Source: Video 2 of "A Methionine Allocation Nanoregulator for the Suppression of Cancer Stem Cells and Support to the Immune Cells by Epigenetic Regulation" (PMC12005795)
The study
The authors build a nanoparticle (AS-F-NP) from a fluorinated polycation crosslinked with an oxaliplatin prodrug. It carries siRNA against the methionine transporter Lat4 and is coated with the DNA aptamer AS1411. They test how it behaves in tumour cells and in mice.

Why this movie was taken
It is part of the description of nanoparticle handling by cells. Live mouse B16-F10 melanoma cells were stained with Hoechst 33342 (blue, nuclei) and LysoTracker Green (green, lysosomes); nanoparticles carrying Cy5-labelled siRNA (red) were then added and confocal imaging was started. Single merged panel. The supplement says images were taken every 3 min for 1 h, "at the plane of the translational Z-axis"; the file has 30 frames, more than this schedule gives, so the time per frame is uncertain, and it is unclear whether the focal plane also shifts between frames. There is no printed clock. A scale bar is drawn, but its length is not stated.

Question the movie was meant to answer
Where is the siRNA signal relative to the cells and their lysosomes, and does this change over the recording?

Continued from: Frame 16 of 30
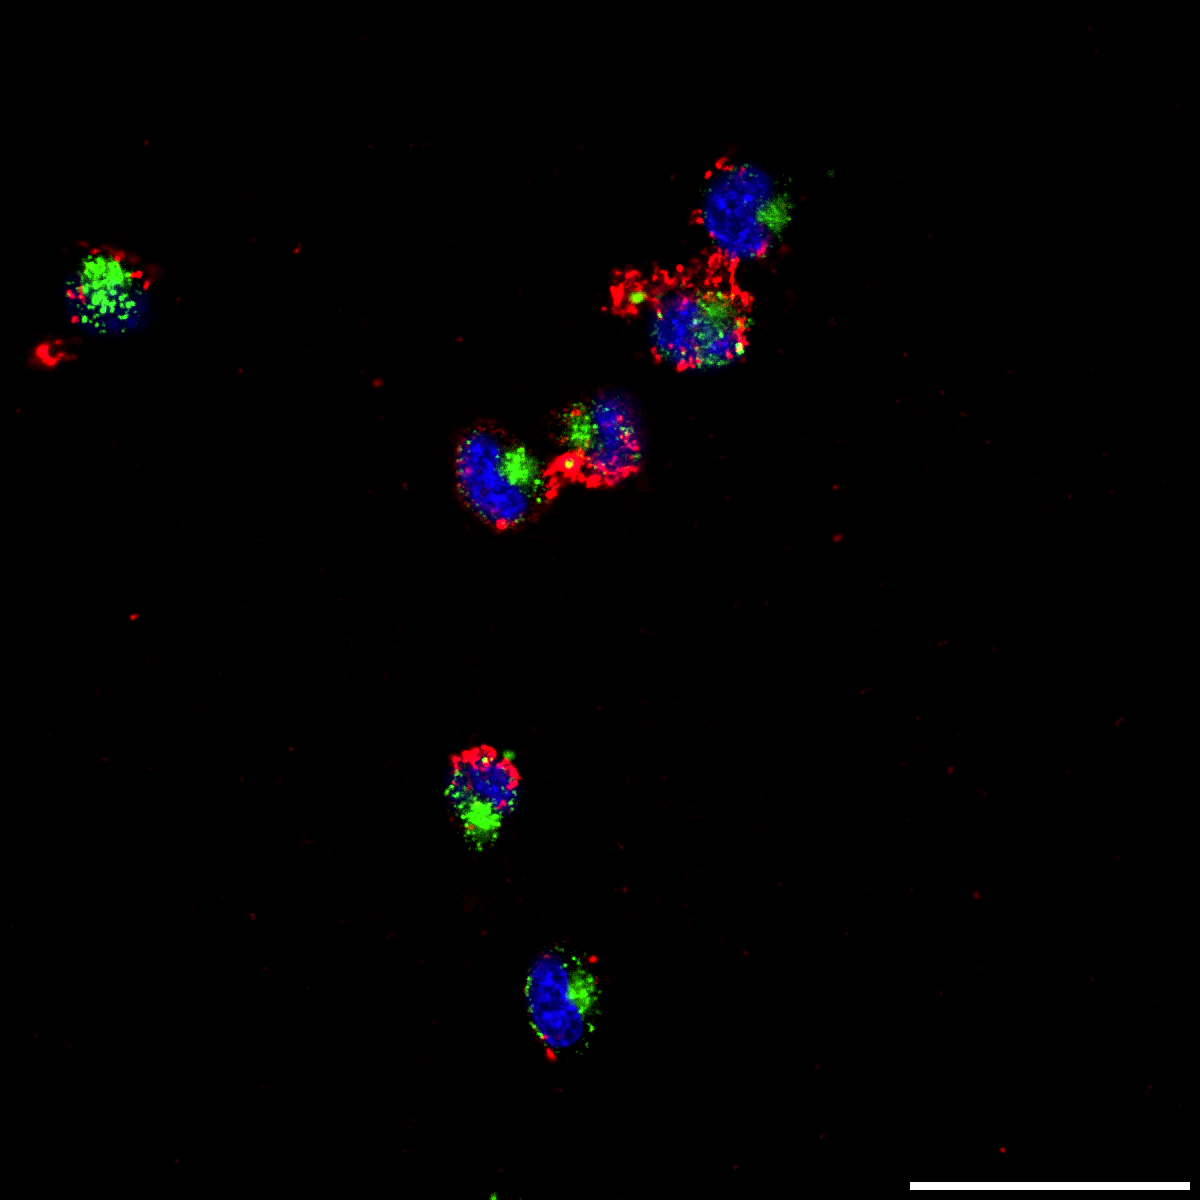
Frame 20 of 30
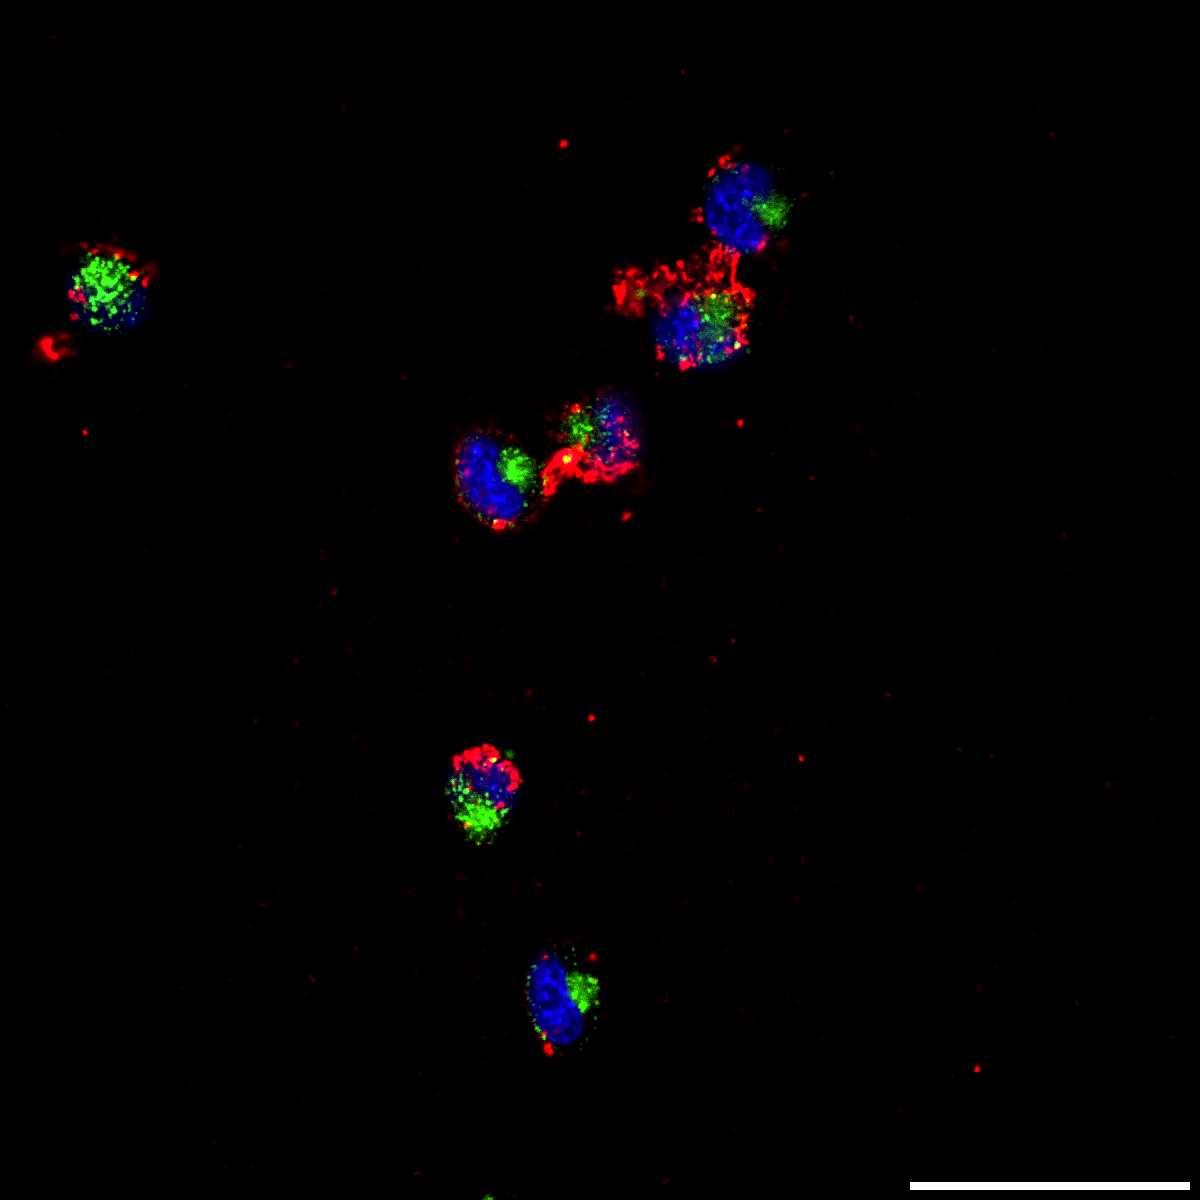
The melanoma cells keep most Cy5-siRNA at the periphery, and contacts with acidic organelles change place rather than build up. In the lower cell of the top pair, a bright double-labelled spot shows where the upper Cy5 patch meets the LysoTracker cluster in the middle of this interval, and by the last frame the bright spot lies elsewhere along the same border. Peripheral cargo meeting moving late endosomes there is plausible, though stacking in depth still fits, and overlap in this patch is no larger than before. Another overlap appears in the lower Cy5 patch of the left paired cell, too recently to judge.

In the possible cell fragment beside the top pair, LysoTracker almost disappears over successive frames. Its Cy5 also shrinks and blurs, and so does the Cy5 clump beside the leftmost cell, while nearby cell clusters keep their LysoTracker. Both clumps are probably low structures leaving focus as the plane rises, so this is poor evidence for lost acidity or endosomal escape.

Cy5 remains punctate with no visible cytosolic spread, and the main perinuclear clusters still hold little. The double-labelled spot between the paired cells endures, supporting stable association there.

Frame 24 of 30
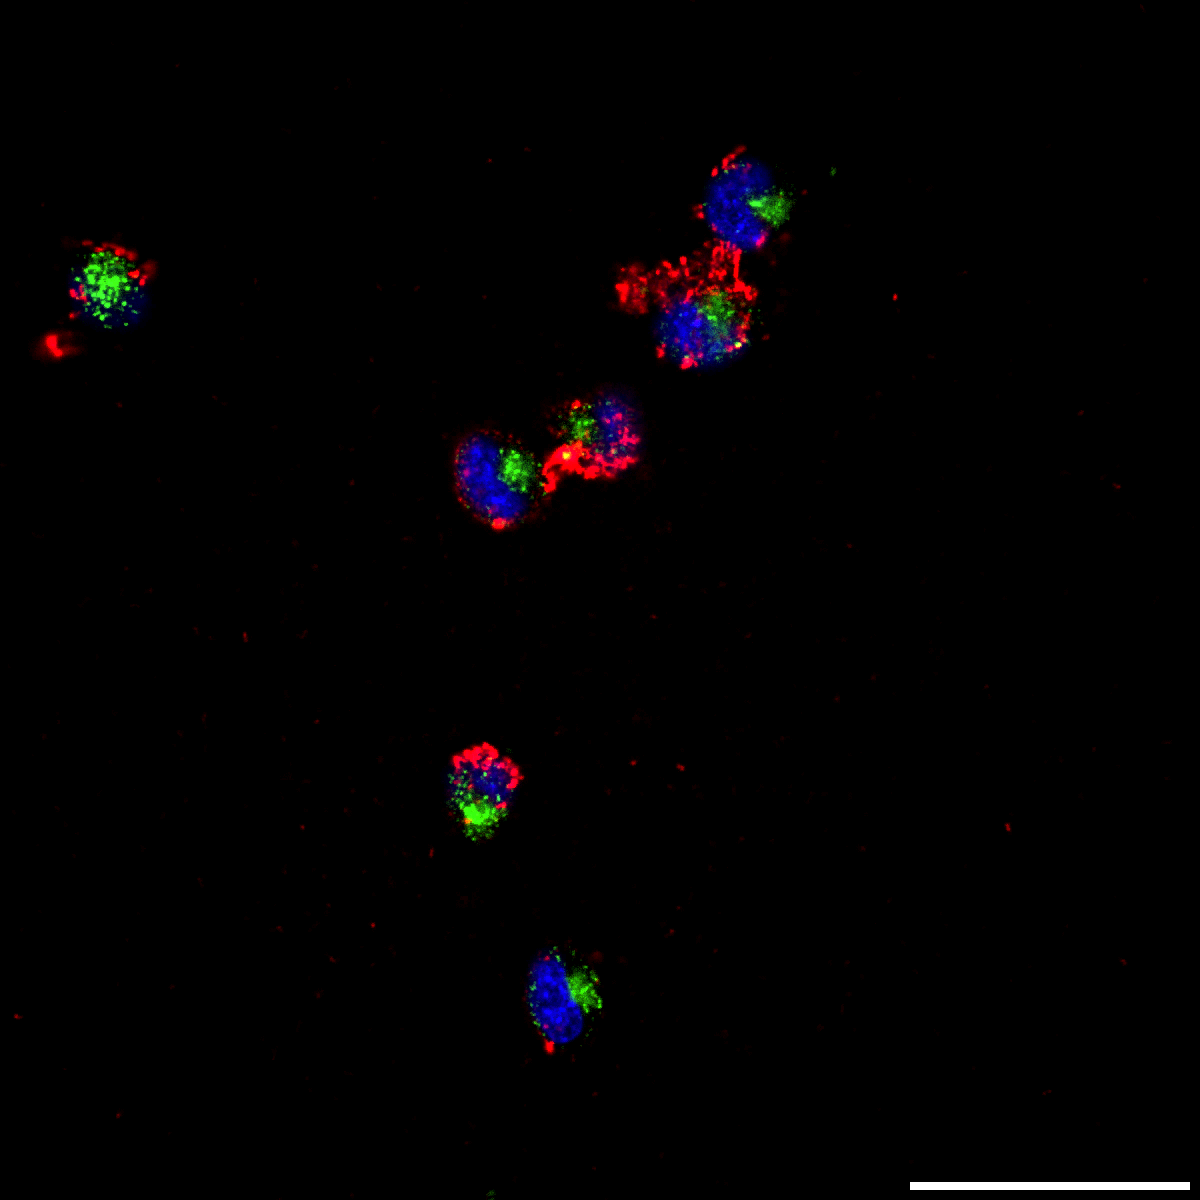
The melanoma cells show little further loading of acidic organelles, and several contacts between Cy5-siRNA and LysoTracker are proving short-lived. In the lower cell of the top pair, the double-labelled spots at the upper Cy5 patch fade, leaving the rim body as its clearest overlap. The overlap under the left paired cell mostly loses LysoTracker, so it was not stable. The cap spot I called stable is also no longer clear, which weakens that reading.

Two associations last: the spot between the paired cells, though smaller, and a Cy5 spot at the edge of the perinuclear cluster in the upper of the two lower cells. The latter could be limited inward delivery, but not bulk transport.

LysoTracker thins in several clusters holding little Cy5, including that of the left paired cell, so bleaching, dye loss or focal shift explains much of the fading better than particle-driven escape. Cy5 stays punctate and peripheral, without visible cytosolic spread.

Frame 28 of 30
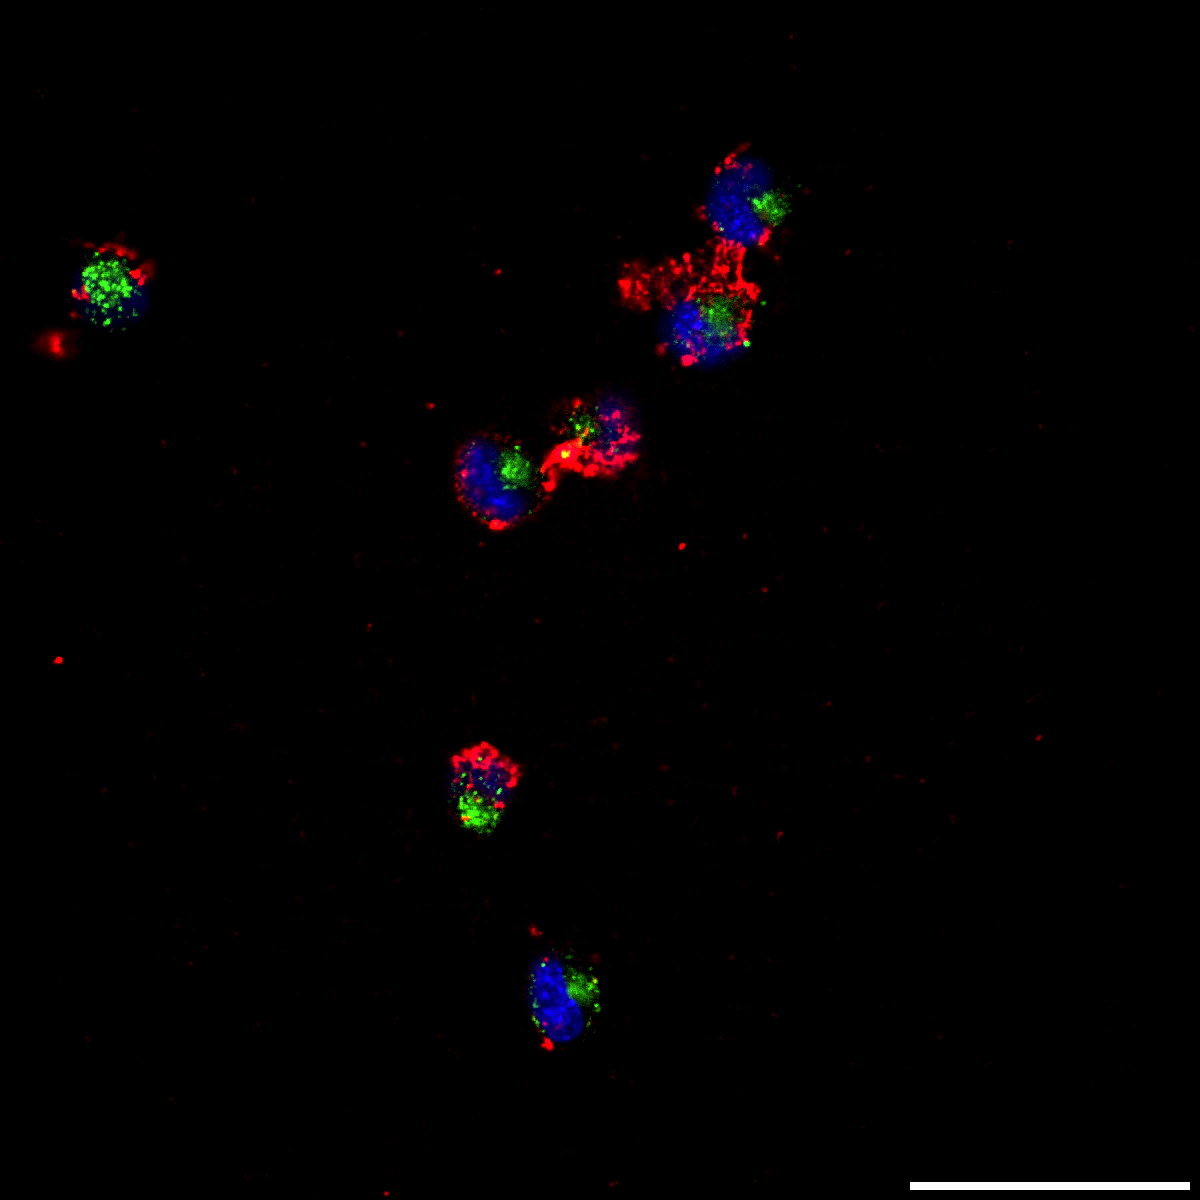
The melanoma cells remain in the slow phase: Cy5-siRNA stays bound or held at their edges, and contact with acidic organelles is limited and changing. At the rim of the lower cell in the top pair, previously its clearest overlap, the two labels come apart. The Cy5 spot stays where it was, while the LysoTracker body now lies about one body width or more farther out and carries little Cy5. The acidic organelle may have moved off, leaving cargo that was only touching it or stacked over it, or a different organelle may have come into the plane as the first left. Neither reading shows rupture or escape.

The spot between the paired cells still carries both labels in every frame. Just above it, specks of mixed signal persist where the Cy5 mass meets the right-hand cell's perinuclear cluster, and the cluster-edge spot in the upper of the two lower cells also remains. Limited delivery to late endosomes or lysosomes is plausible at these contacts, though stacking in depth still fits. A small double-labelled spot is also visible again in that cell's cap, perhaps not the same organelle as before. Most perinuclear clusters hold little Cy5, and no cytosolic spread is visible.

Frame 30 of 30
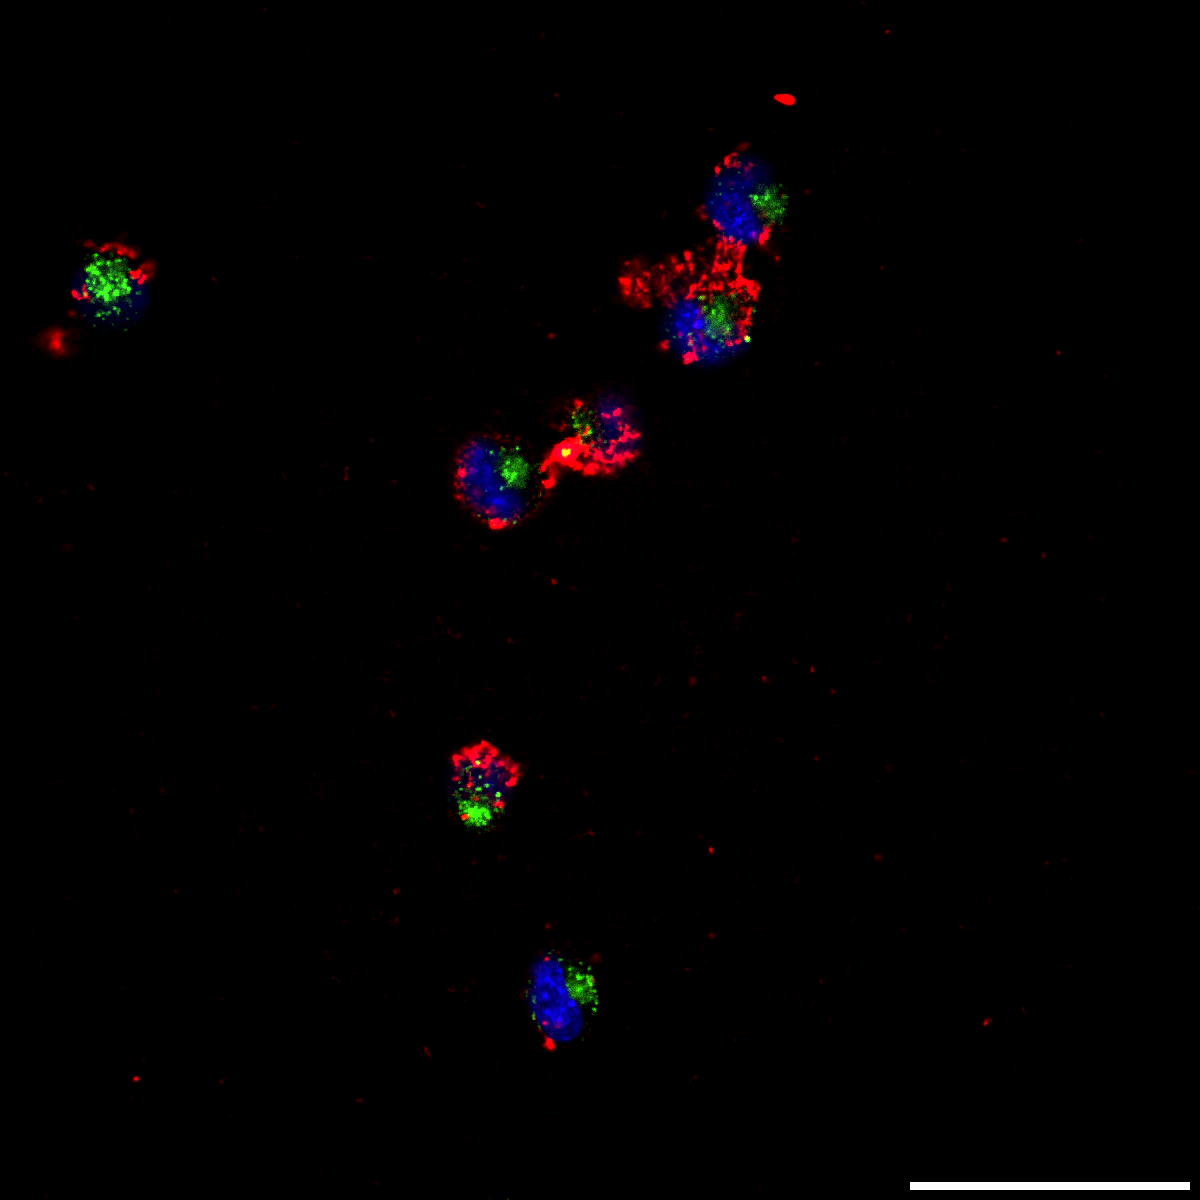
The melanoma cells end the recording with most Cy5-siRNA still held at their edges and only a few lasting contacts with acidic organelles. The rim body in the lower cell of the top pair regains some Cy5 overlap by the last frame, but where it meets the Cy5 strand above it, not at the Cy5 spot that remains beside it. This looks like a changing contact between an acidic organelle and peripheral cargo, in depth or in position, rather than one vesicle losing and regaining its load. The small double-labelled spot in the cap of the upper of the two lower cells is still visible.

The spot between the paired cells keeps both labels, remaining the best candidate for cargo in a late endosome or lysosome, and the cluster-edge spot also remains. Most perinuclear clusters hold little Cy5, and no diffuse cytosolic signal appears.

Overall, the movie supports cell association and probably limited endosomal entry. It does not show bulk lysosomal delivery or escape. Released siRNA could be too dilute to see: in other cells, detecting it at low dose took a highly sensitive detector (PMC9968291), and here the dim end of the display is cut to black. The probable focal shift also prevents separating uptake fully from surface binding.

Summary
B16-F10 melanoma cells gather acidic organelles, marked by LysoTracker, beside indented nuclei. Particles captured at the membrane would normally be endocytosed and travel toward these clusters. Times can only be given as frames, nominally within one hour.

At frame 1, bright Cy5-siRNA already lies mostly along cell margins and on two clumps without a visible nucleus, with only about 15% of its area in loose specks. By frames 3 to 5 the cells carry bright patches. These thicken until about frame 12, especially between the paired cells, around the top pair and over the upper of the two lower cells, and then change slowly to frame 30. Cy5 stays punctate and largely peripheral. The area sharing LysoTracker peaks around frames 6 to 14, at roughly a tenth of the Cy5, and falls to about 2% by frame 30, largely as LysoTracker thins.

Cell outlines shrink early, LysoTracker puncta come to overlie nuclei, and all seven nuclear sections shrink, by about 23% to 91%, most simply because focus rises through the cells. In the paper's companion movie the total nuclear area does not shrink and LysoTracker area holds over 30 frames, yet Cy5 area still rises about fourfold. Real binding is therefore likely here too, but gains and losses of either label remain hard to interpret.

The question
The movie answers partly. Cy5-siRNA begins at cell margins, on clumps and in the medium (frame 1), spreads along cell edges by frames 3 to 5, and builds dense patches by about frame 12 that remain at frame 30. Most of it lies beside LysoTracker-marked organelles. Lasting overlap is limited: the spot between the paired cells and a spot at the perinuclear cluster edge in the upper of the two lower cells, both from about frame 12 to 30. The rim body of the top pair's lower cell overlaps through frame 24; then its labels separate and only partly touch again. Bulk lysosomal delivery and endosomal escape are not shown. The probable focal shift leaves surface binding, uptake and stacking in depth unresolved.

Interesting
1. Cy5 is densest where neighbouring cells face each other, while the lowest cell carries little. Contacts may trap particles on membrane folds or have more receptor. But the lowest cell's nucleus shrinks least in section, so the plane may never reach its upper membrane, and in the companion movie Cy5 also coats free flanks and lone processes. My confidence in a contact effect is low. Compare isolated and touching cells in full z-stacks with a membrane dye, nucleolin staining and a scrambled aptamer.

2. Two clumps without a visible nucleus, beside the leftmost cell and near the top pair, hold about 39% of the bright Cy5 at frame 1. The first peaks by about frame 3, the second by about frame 12, and both then fade and blur, probably leaving focus. Particles may therefore stick to debris or shed membrane without active uptake. I am moderately sure of the binding, not of what the clumps are. Test with a membrane dye, cells at 4 °C and a surface quencher or wash.

3. All cells lose their thin margins by frame 5, and LysoTracker area falls by about 83% by frame 30, even where Cy5 is scarce. Focal shift is the likeliest main cause, since LysoTracker holds over 30 frames in the companion movie, with dye loss possibly adding to it. Rounding from stress or altered acidity is possible; my confidence in a biological cause is low. Test with full z-stacks, particle-free controls and a ratiometric pH probe.

